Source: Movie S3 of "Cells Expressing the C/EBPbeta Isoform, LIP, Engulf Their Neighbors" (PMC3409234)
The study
The authors use an adenovirus to overexpress LIP, a short isoform of the transcription factor C/EBPbeta, in the human breast cancer line MDA-MB-468, and examine how these cells behave and how they interact with neighbouring cells.

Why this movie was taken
It is one of several time-lapse recordings of a mixed, matrix-attached culture. LIP-expressing cells are GFP positive (green); uninfected MDA-MB-468 cells are labelled with CellTracker orange dye (orange-red). The two were mixed 1:3 (green to orange) and plated on coverglass dishes; the methods give imaging from about 36 h after mixing. Single panel, both colours merged, Olympus BX61WI upright microscope, 40x objective, 37°C chamber. The clock at top right (h:min:s) runs from 0 to about 5 h over 51 frames, about 6 min apart; the caption instead says every 4 min for 6 h. No scale bar is visible.

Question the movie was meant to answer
How do green LIP-expressing cells and orange-labelled cells interact over several hours, and how do the shape and position of each change?

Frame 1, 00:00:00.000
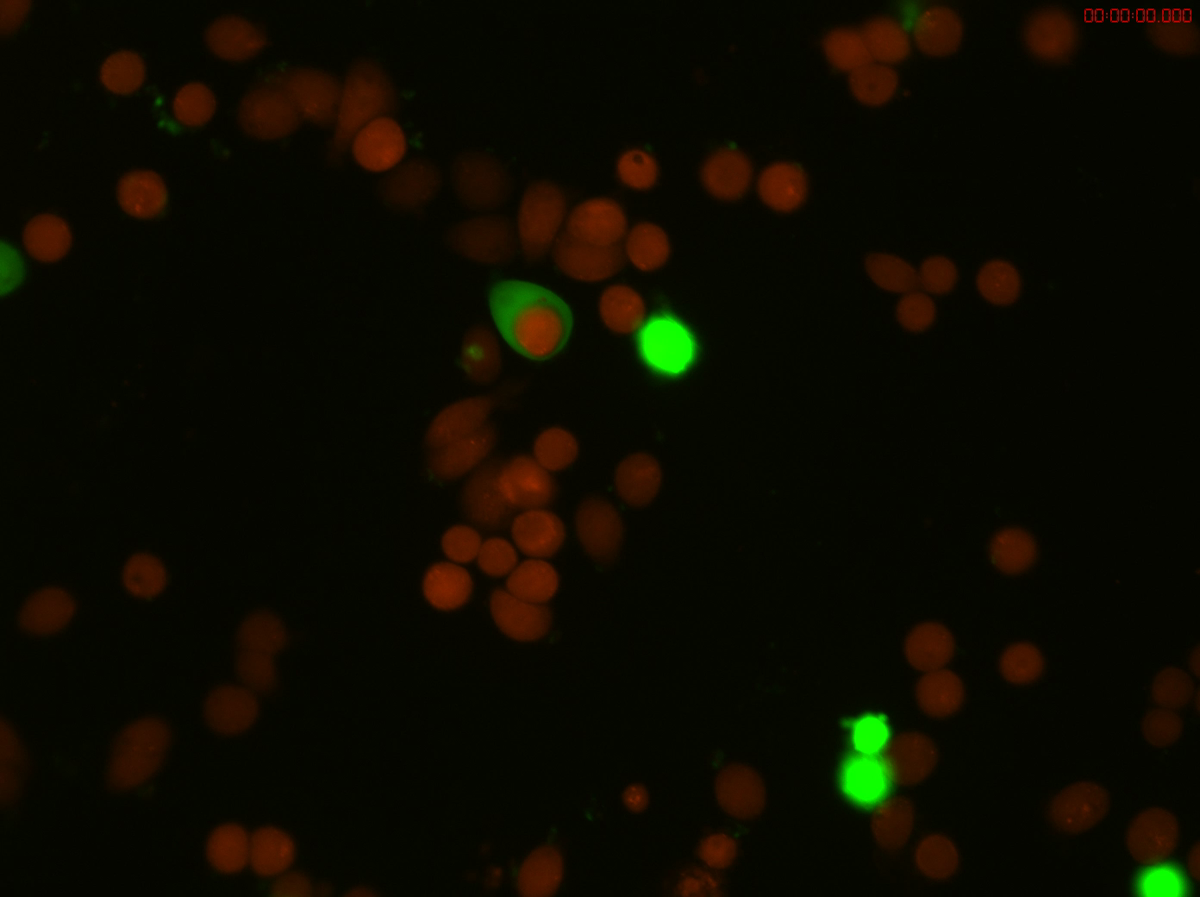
These are basal-like, triple-negative breast cancer cells in which C/EBPbeta signalling has been tilted toward LIP. LIP keeps the DNA-binding and dimerisation domains but lacks most of the activation domain, so it can oppose the longer LAP isoforms. GFP marks the adenovirus-infected cells, while CellTracker, a dye retained in cytoplasm, marks uninfected neighbours. MDA-MB-468 cells normally attach rather loosely, as rounded cells and small clusters. The experiment asks whether LIP changes how a cell treats its neighbours: by adhering, migrating, engulfing or dying.

At the start, most uninfected cells are round or oval, singly or in clumps, with few spread ones. The few LIP cells already differ among themselves. Several are compact and intensely GFP-positive, and one of a touching pair carries small surface protrusions, possibly blebs of a stressed cell. Near the centre, a larger, dimmer LIP cell has its GFP cytoplasm wrapped around a round, dye-labelled cell, suggesting a cell-in-cell structure; widefield overlap could mimic this, so co-movement will be the test. A neighbouring dyed cell shows a GFP spot, perhaps ingested or overlying debris. A compact LIP cell also touches or nearly touches a dyed neighbour. How any of these contacts arose precedes the recording.

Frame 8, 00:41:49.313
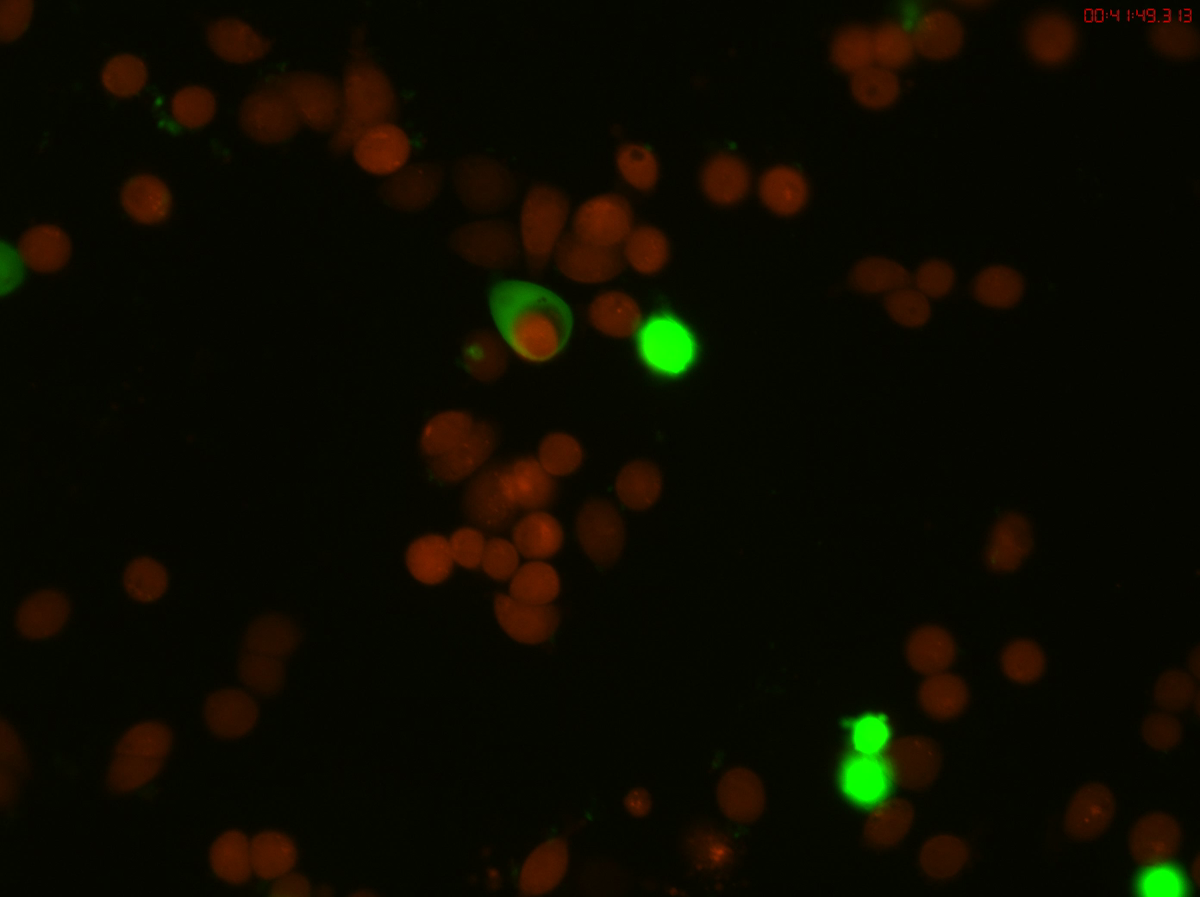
The dyed cell stays lodged in the dimmer LIP cell and shifts by about an eighth of its own diameter toward the host's outer edge. It keeps its dye, so its membrane is probably intact, with no sign yet of digestion or escape. The GFP picture is one unchanged image through this interval while the dye picture is renewed each time. The dark crescent behind the cell and the mixed rim in front are therefore the moving cell laid over a fixed picture of its host, and do not show a fluid-filled vacuole. Whether the host's cavity travels with its guest cannot be read yet.

The uninfected cells are more active. The one beside the compact LIP cell stretches toward it by about 12 min, then rounds back and draws slightly away: a transient probe without engulfment. An isolated dyed cell becomes two-lobed by about 24 min, and granular cells near the bottom edge blur, so some dyed cells are probably already blebbing or dying. Others shift within clumps, probably through actomyosin contractility and weak adhesion.

The LIP cells cannot be called still, because their image is not renewed; the persisting protrusions on one of the pair could be blebs or stable projections.

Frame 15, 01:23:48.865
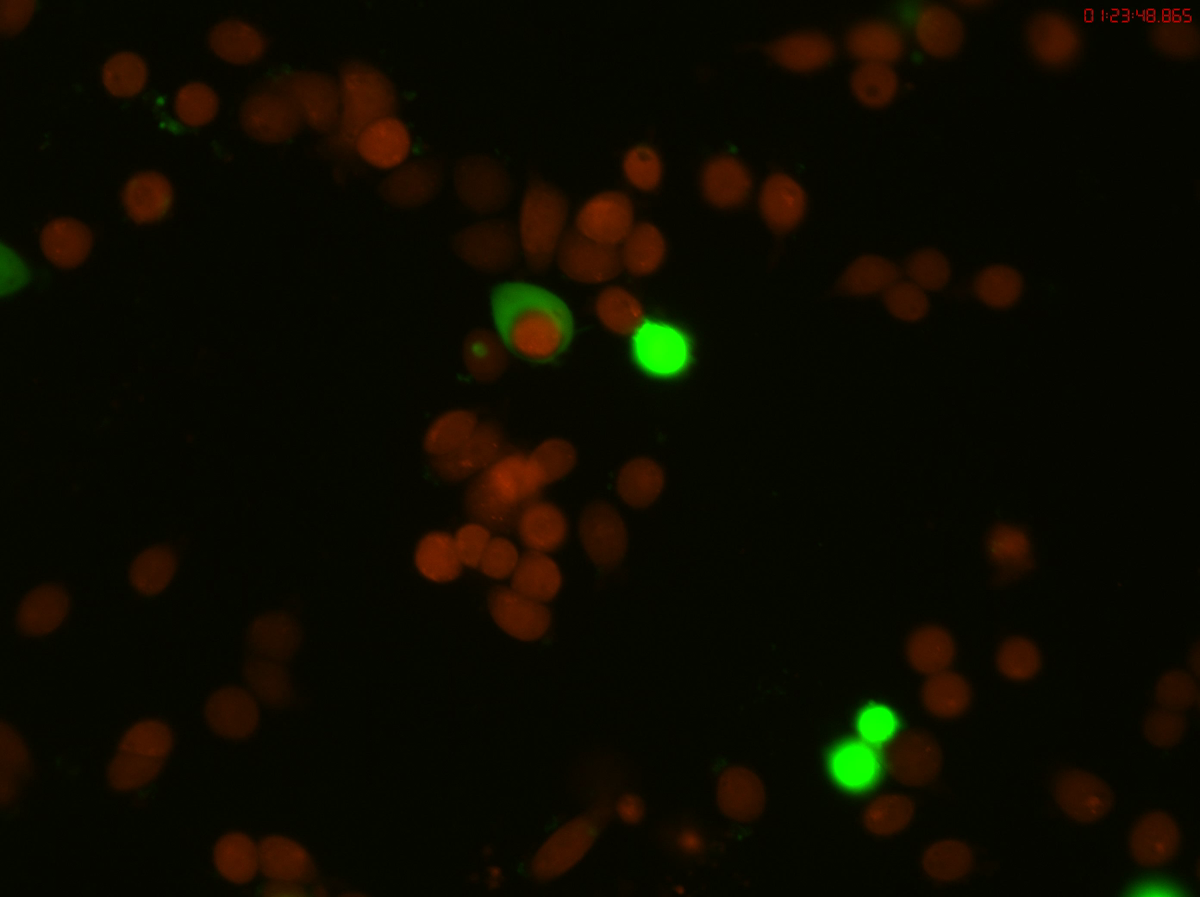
The LIP cell's cavity has moved with the dyed cell inside it, the best evidence so far that the two are physically coupled. The GFP picture is renewed at 0:48, and the low-GFP disc in the host has shifted by about as much as the dyed cell has since the start, so the two line up again. The host's own cytoplasm is displaced there, which argues against simple overlap, though a deep pocket open to the medium remains possible. Retained dye argues against digestion.

The same renewed picture shows LIP cells changing over the preceding 48 min. The touching pair has pivoted and its protrusions are not visible, the host carries a thin thread toward the compact LIP cell, and the bottom-edge LIP cell is largely out of view. These cells are less inert than they looked, although focus may contribute.

The uninfected cells remain busy. One leaves its clump at the top edge behind a thin pointed process, probably by actin-driven protrusion, and another moves away from the left-edge LIP cell. The isolated lobed cell compacts by about 1:12 and then bulges again, favouring blebbing over division. The dyed cell beside the compact LIP cell tapers toward it without being engulfed.

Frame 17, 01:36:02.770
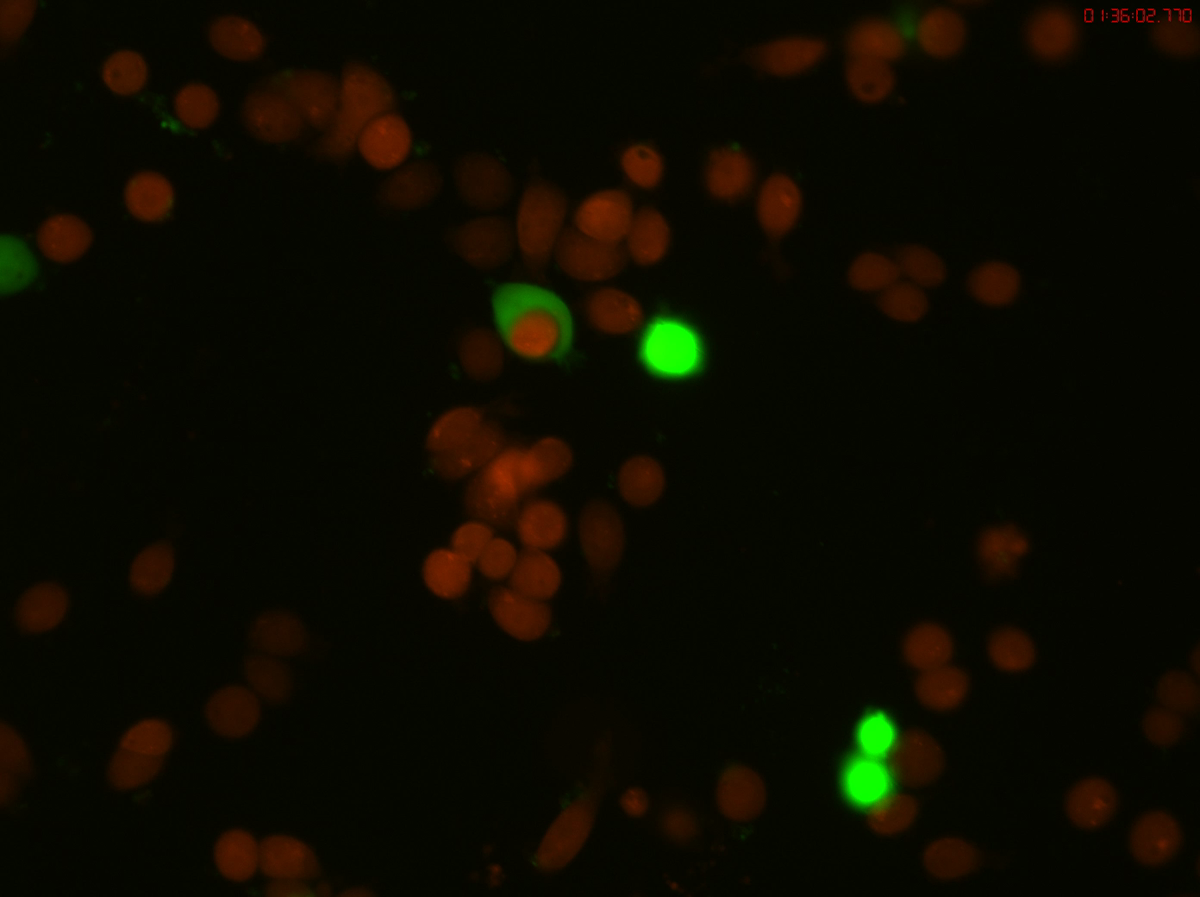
The uninfected cells keep probing their surroundings. The dyed cell beside the compact LIP cell stretches onto it at about 1:30 and recoils within 6 min, leaving a gap: a second transient contact without engulfment. The migrant from the top-edge clump flattens and lengthens its leading process, and others grow thin extensions while one in the right-hand trio rounds up, probably through actin protrusion balanced by contraction. The isolated lobed cell stays irregular, again favouring blebbing and possibly early death.

The LIP cells have also changed, over the 48 min since their GFP picture was last renewed rather than in one jump. The host has replaced its thin thread with a tuft of projections near the enclosed cell and a small process at its opposite tip, so its margin is being remodelled. One of the touching pair again carries a small projection, the central compact cell has shifted, and the bottom-edge LIP cell is out of view. These may be active shape changes, drift of loosely anchored cells, or focus. The GFP spot is gone from its dyed cell, which fits overlying debris, though when it left is unknown.

The enclosed cell still fills the host's low-GFP cavity and keeps its dye, with no digestion or escape.

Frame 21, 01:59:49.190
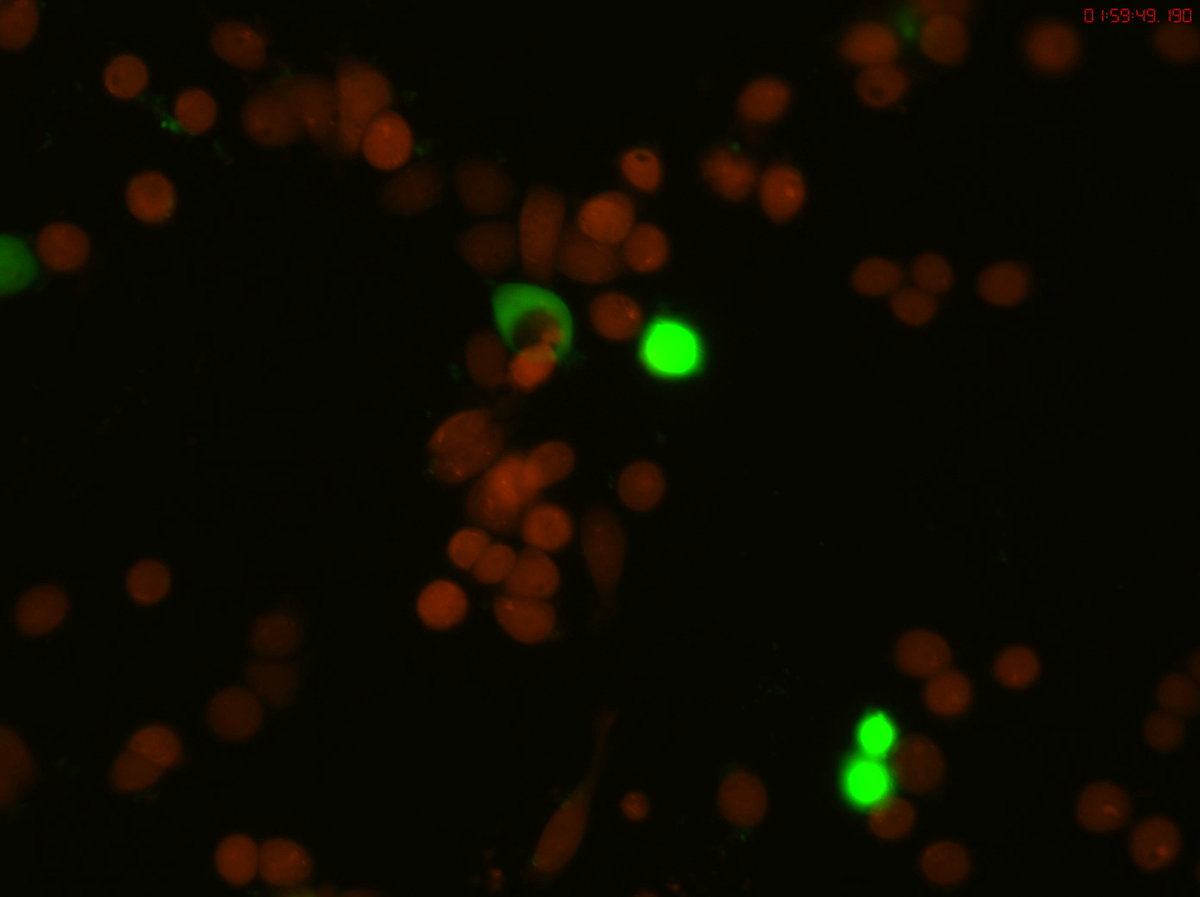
The uninfected cell lodged in the spread LIP cell is now squeezing out, the first clear sign of escape. It shifts to one side of its cavity by 1:48. By 1:54 a beaded dyed bulge appears beyond the host's lower edge, and within another 6 min most of the cell is outside, pinched at the rim with a piece still within. The hourglass shape suggests passage through a narrow opening, probably driven by the inner cell's contractility and bleb-like protrusion, with pressure from the host also possible.

The sharp empty cavity left behind is misleading, because the GFP picture dates from 1:36, when the cell still filled it. The host's own faint signal in the dye picture already spreads across part of that space by 2:00, so the host is probably closing up as its guest leaves. The cell's fit in a low-GFP cavity, followed by pinched exit, favours real enclosure over overlap; a deep open pocket remains possible. Retained dye argues against digestion.

The bulging isolated cell blurs and vanishes by 1:47, probably detaching, which fits death without proving it. The top-edge migrant rounds up, a dyed cell leaves the lower clump, and the spindle cell near the bottom extends its process. The compact LIP cells cannot be judged between GFP renewals.

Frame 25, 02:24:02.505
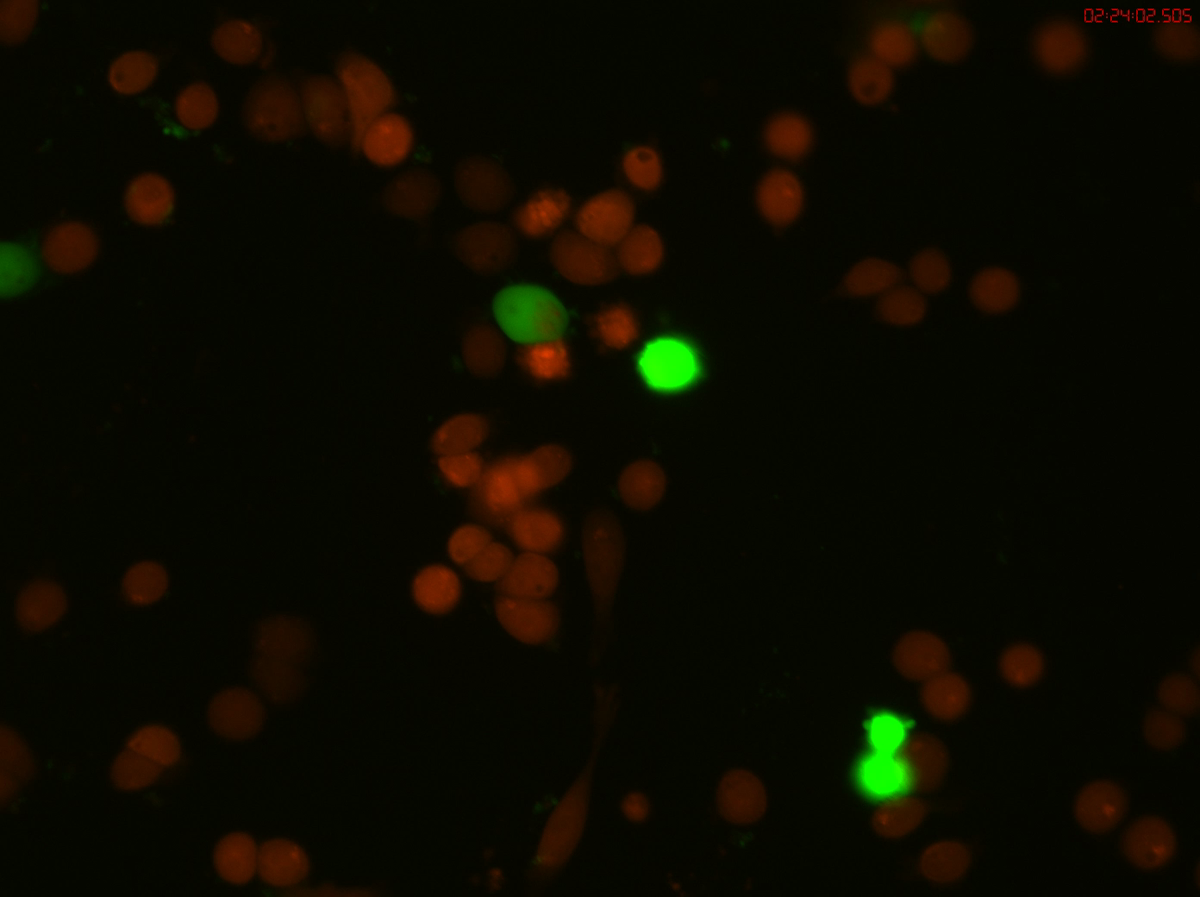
The uninfected cell leaves its LIP host incompletely: most of it lies outside, but a small dyed piece stays within the host's outline beside the exit. The host's faint signal in the dye picture shows that it draws in and fills the former cavity by about 2:00 to 2:06, as the cell comes out. The GFP picture, renewed at 2:24, confirms a smooth oval host with GFP throughout but thinner over the dyed patch. The cavity that seems to stay open until 2:18 is only the older GFP picture. A retained fragment is the likely reading, although material stuck to the surface could look similar. The host seems intact and contractile.

The released cell may not be healthy. Its surface turns lobed and granular by about 2:06 to 2:12 and stays so, which looks like sustained blebbing and perhaps early apoptosis. My earlier reading of active escape should therefore include exit, or expulsion, of a dying cell. Two more dyed cells follow: the tapered one above the host rounds up and then fragments into lobes, and the one beside the compact LIP cell roughens from 2:18. Neither was seen enclosed, so enclosure is not required.

In the upper right, another dyed cell blurs and disappears, probably detaching. The two spindle cells extend processes toward each other.

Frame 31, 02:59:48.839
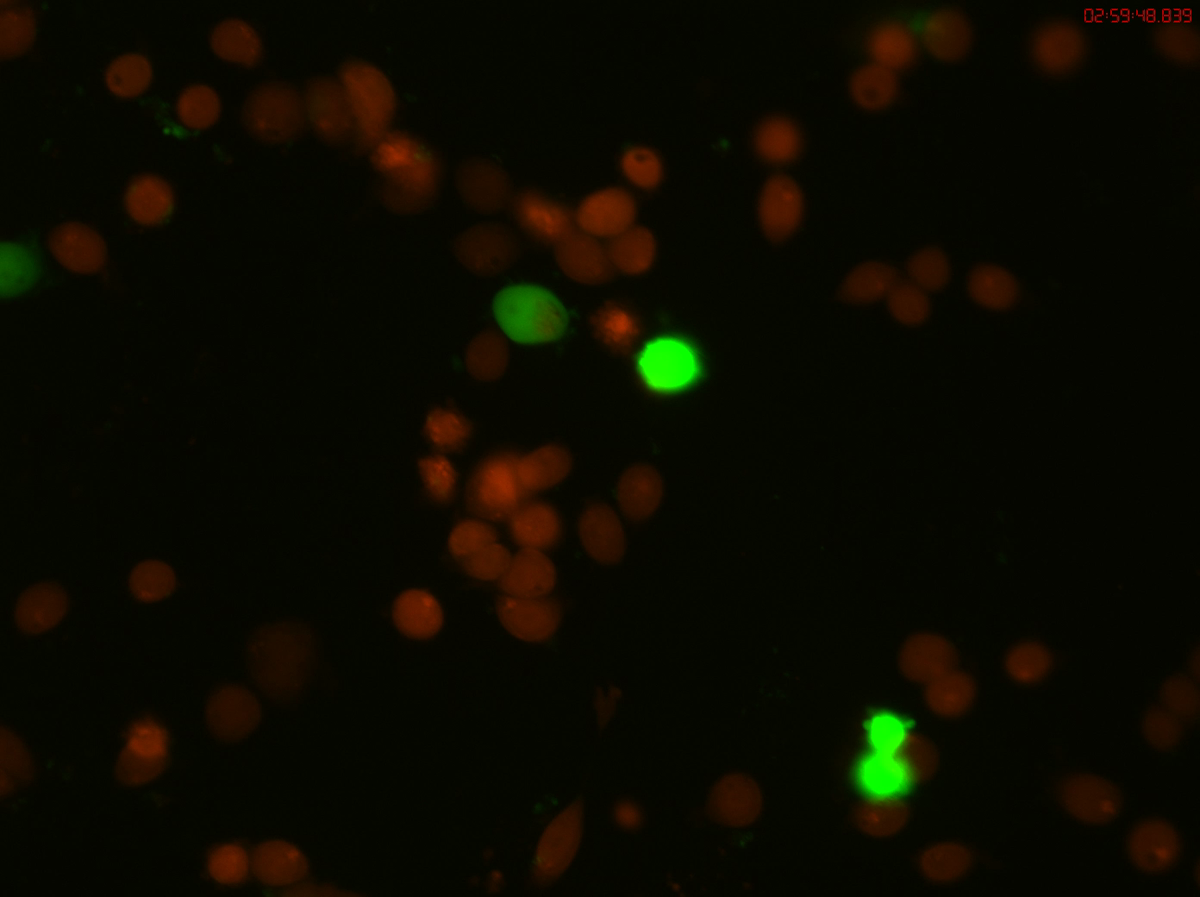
The uninfected cells are now failing one after another. The released cell pushes out a large round bleb at about 2:30, blurs against its former host from 2:42, and is gone by 3:00. That sequence fits a dying cell losing adhesion and lifting away, and strengthens the idea that the host shed a failing cell. The host's faint outline stays a smooth oval, and the dyed patch near its exit edge remains after the released cell has gone. The patch is therefore not glare from that cell; it holds well under a tenth of the inner cell's dye, probably in a fragment left behind. GFP is not renewed in this interval, so finer changes in the LIP cells are unknown.

In the lower clump, two touching dyed cells roughen in turn, the lower by about 2:36 and the upper from about 2:48, and separate from their neighbours. Two more, in the upper-left clump and the lower-left pair, become lobed near the end. This looks like apoptotic blebbing, unproven without a death marker. Several are far from any visible LIP cell, so direct contact seems unnecessary; dye or light stress is possible.

Both spindle cells retract, the upper becoming oval, and the lower leaves the tip of its process behind as a dyed fragment, so their approach did not last.

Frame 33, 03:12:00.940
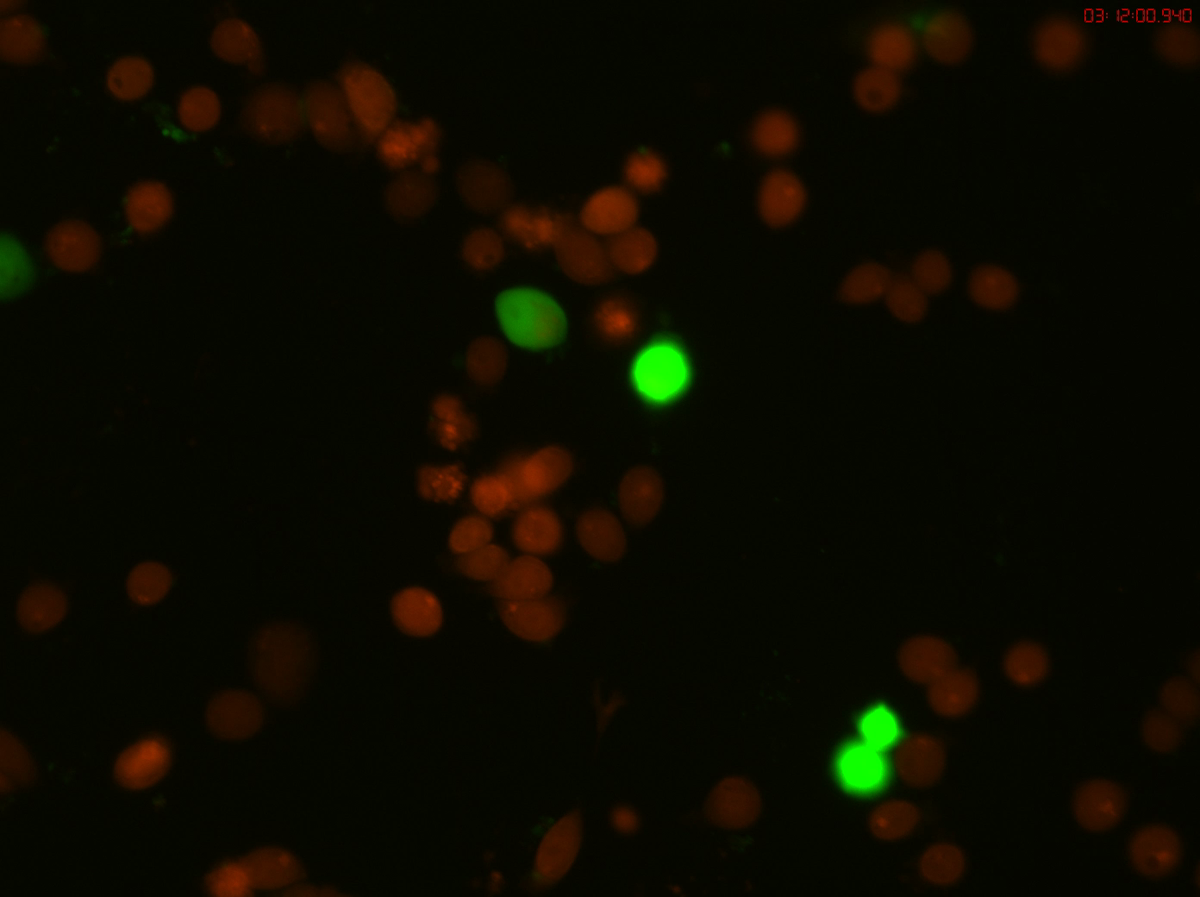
The uninfected cells that had begun blebbing are now breaking into clusters of lobes, which strengthens the reading of apoptosis, though no marker confirms it. The failing cell in the upper-left clump fragments and separates from its intact neighbour, the tapered cell above the former host spreads into granular lobes, and the two beside the lower clump become coarser. They keep dye in the pieces, as expected when fragments stay membrane-bound. Another dyed cell above this group loses its smooth outline, while a flattened neighbour rounds up within the last 6 minutes.

At lower left, the lobed cell blurs and slides over its smooth, dimmer partner, so the two look like a single bright oval. This is probably overlap of a loosening cell with its neighbour rather than recovery. One of the bottom-edge pair also turns granular by about 3:06.

The GFP picture is renewed at 3:12 and shows what changed over the preceding 48 min. The LIP cells remain whole. The host has become slightly lemon-shaped and still carries its dyed patch at nearly unchanged brightness, with no new engulfment. The touching pair has pivoted and its projections have changed shape, which could be active remodelling, passive movement or focus.

